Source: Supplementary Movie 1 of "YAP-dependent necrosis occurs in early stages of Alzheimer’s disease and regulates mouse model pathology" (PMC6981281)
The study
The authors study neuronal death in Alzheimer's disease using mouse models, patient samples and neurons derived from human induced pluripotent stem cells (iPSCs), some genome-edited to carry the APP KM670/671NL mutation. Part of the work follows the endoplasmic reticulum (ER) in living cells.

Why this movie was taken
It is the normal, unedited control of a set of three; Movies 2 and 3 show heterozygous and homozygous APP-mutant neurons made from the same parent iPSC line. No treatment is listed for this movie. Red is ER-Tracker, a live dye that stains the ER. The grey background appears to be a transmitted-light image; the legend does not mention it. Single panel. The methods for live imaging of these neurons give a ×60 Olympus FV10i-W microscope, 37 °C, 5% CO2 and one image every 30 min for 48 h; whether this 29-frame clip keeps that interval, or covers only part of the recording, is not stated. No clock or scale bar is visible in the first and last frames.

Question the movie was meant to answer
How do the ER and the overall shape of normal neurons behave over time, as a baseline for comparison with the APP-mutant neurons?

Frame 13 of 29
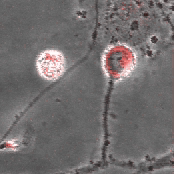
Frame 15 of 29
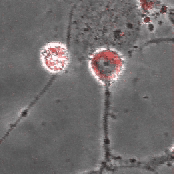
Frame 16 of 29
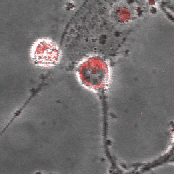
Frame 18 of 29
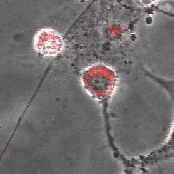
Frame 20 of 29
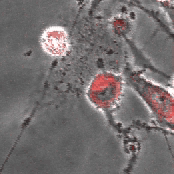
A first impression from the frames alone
Neuron soma appears to ride on the granular cell: it keeps almost the same offset from one of that cell's inclusions, including through a reversal of direction. Seen: one compact dark inclusion on the granular cell can probably be followed in frames 15-20. In frames 16-18 its offset from the soma centre looks constant to within a few contact-sheet pixels. Both rise slightly from 16 to 17 and then drop together from 17 to 18. The offset changes more by frames 19-20. Inference: towing by the neurite alone would not predict a shared reversal, so the soma was probably attached to the granular cell, or carried on it, during this window. Neurite shortening could then be partly a consequence of carriage. This sharpens the earlier notes, which treated neurite tension and zippering as the main driver around frame 18.

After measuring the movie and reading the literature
Nerve cell body moves with neighbouring flat cell
For three time steps in one recording, a nerve cell body and the flat grainy cell it touches moved together; in one of those steps the sideways motion cannot be explained by pulling along its visible nerve fibre, while in another it can.

What is untested comes first: nothing in this recording measures contact, force or attachment, and the type of the granular cell is unknown. The evidence is one neuron on one granular cell in one movie; none of five other movies offers the same geometry.

The observation holds. In 3 of 9 tracked steps (frames 15-18) a dark inclusion of the granular cell and the soma differ in displacement by only 2.2-3.7 px, while the soma moves 5.5-14.8 px. In the other six they differ by 5-16 px. A second inclusion and patches of texture also moved with the soma from 15 to 16 and 16 to 17, but a red blob on the cell moved separately, one lower-right feature did not follow from 15 to 16, and texture could not be matched from 17 to 18. Marks fixed in the field move at most 1.2 px per step, so this is not drift.

The first reader argued that a shared reversal rules out towing by the neurite. That test came out against the claim. The upward leg is small, and a bead on the neurite reverses as well. From 17 to 18 the bead moves furthest (14.7 px), then the soma (12.1), then the inclusion (9.5), while the neurite slides along an unchanged path and lengthens by 2.8 px between soma and bead. Pull from the neurite side fits that step at least as well as carriage.

The step from 15 to 16 is different. Soma and inclusion move about 15 px, yet the bead moves about 2 px and the neurite shaft, measured without the bead, shifts by a median of 0 px. The soma's 12 px leftward motion lies across the neurite, so pull along this neurite cannot explain it. Its downward part could be neurite contraction, since the bead-soma length falls by 5.6 px. Attachment to the moving granular cell is the simplest reading, but an actively moving neuron, or processes hidden by that cell, could do the same.

So carriage is favoured in one step of three, undecided in one and not favoured in one. Attachment was not lasting: from 12 to 13 the inclusion moves without the soma, and from 19 to 20 they slip by 16 px.

The paper uses Movies 1-3 for ER ballooning. The text passages, Figs 6, 8 and 10 and the supplements searched do not mention this motion. Passive displacement of neuron bodies by other cells is known in the zebrafish olfactory placode (PMC5561127), and neurite-tension dragging is known in culture (PMC3222678). What remains new is a single-cell example.

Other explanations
1. Pull through the visible neurite moves the soma and the granular cell follows. For: shared reversal, bead>soma>A and axial sliding in 17→18. Against: sideways motion in 15→16 with a still neurite. About 0.15 as sole cause over all three steps.
2. The neuron moves itself, or is drawn by processes hidden under the granular cell, and that cell's edge is dragged. For: soma and cell are in contact. Against: an inclusion and texture about 30 px from the soma centre move with it. No force readout, so not excluded. About 0.15.
3. Independent motions that coincide. For: only 3 steps, selected window, and A and soma step directions are within 20° in 6 of 9 steps although most of those are not locked in distance beyond frames 15-18, so both may simply drift the same way. Against: p 0.0016 and 0.006. About 0.08.
4. Field drift or focus. Against: fixed marks move ≤1.2 px. About 0.01.
5. Bead slides along the neurite. Would weaken bead-based arguments in both directions; the 15→16 result stands without the bead, from the shaft centreline.

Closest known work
Nearest opened: PMC5561127, zebrafish olfactory placode: neuron bodies move passively by extrinsic forces from other cells while axon tips stay anchored. Same: soma displaced by neighbours while its process is held. Differs: in vivo, many cells, ablation tests, axon lengthens. Left as new: only a single-cell instance in an iPSC-derived culture, without a perturbation.
PMC3222678 (opened): cultured neurons coupled by tense neurites drag each other and cluster. Same: the main rival here. Differs: no flat-cell carriage in the passages read.
PMC9581577 (opened): astrocytes speed clustering in human iPSC neuron cultures. Same: non-neuronal cells influence neuron position. Differs: culture level, no single-soma tracking in the passages read.
PMC11790904 (not opened, listing): membrane tension triggers somal translocation; cell-intrinsic.
PMC8129100 (not opened, listing): neuron and astrocyte aggregation and sorting in 3D.

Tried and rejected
Background phase correlation for drift was unstable and replaced by six fixed marks. Texture block matching gave usable vectors mainly in 13→14, 15→16, 16→17 and 21→23, and spurious ones elsewhere, including 17→18. The red blob does not follow the soma. The argument that a shared reversal excludes neurite towing was rejected because the bead reverses too. A neurite-centreline and arc-length test was added: it supports independence from the neurite in 15→16 and not in 17→18.

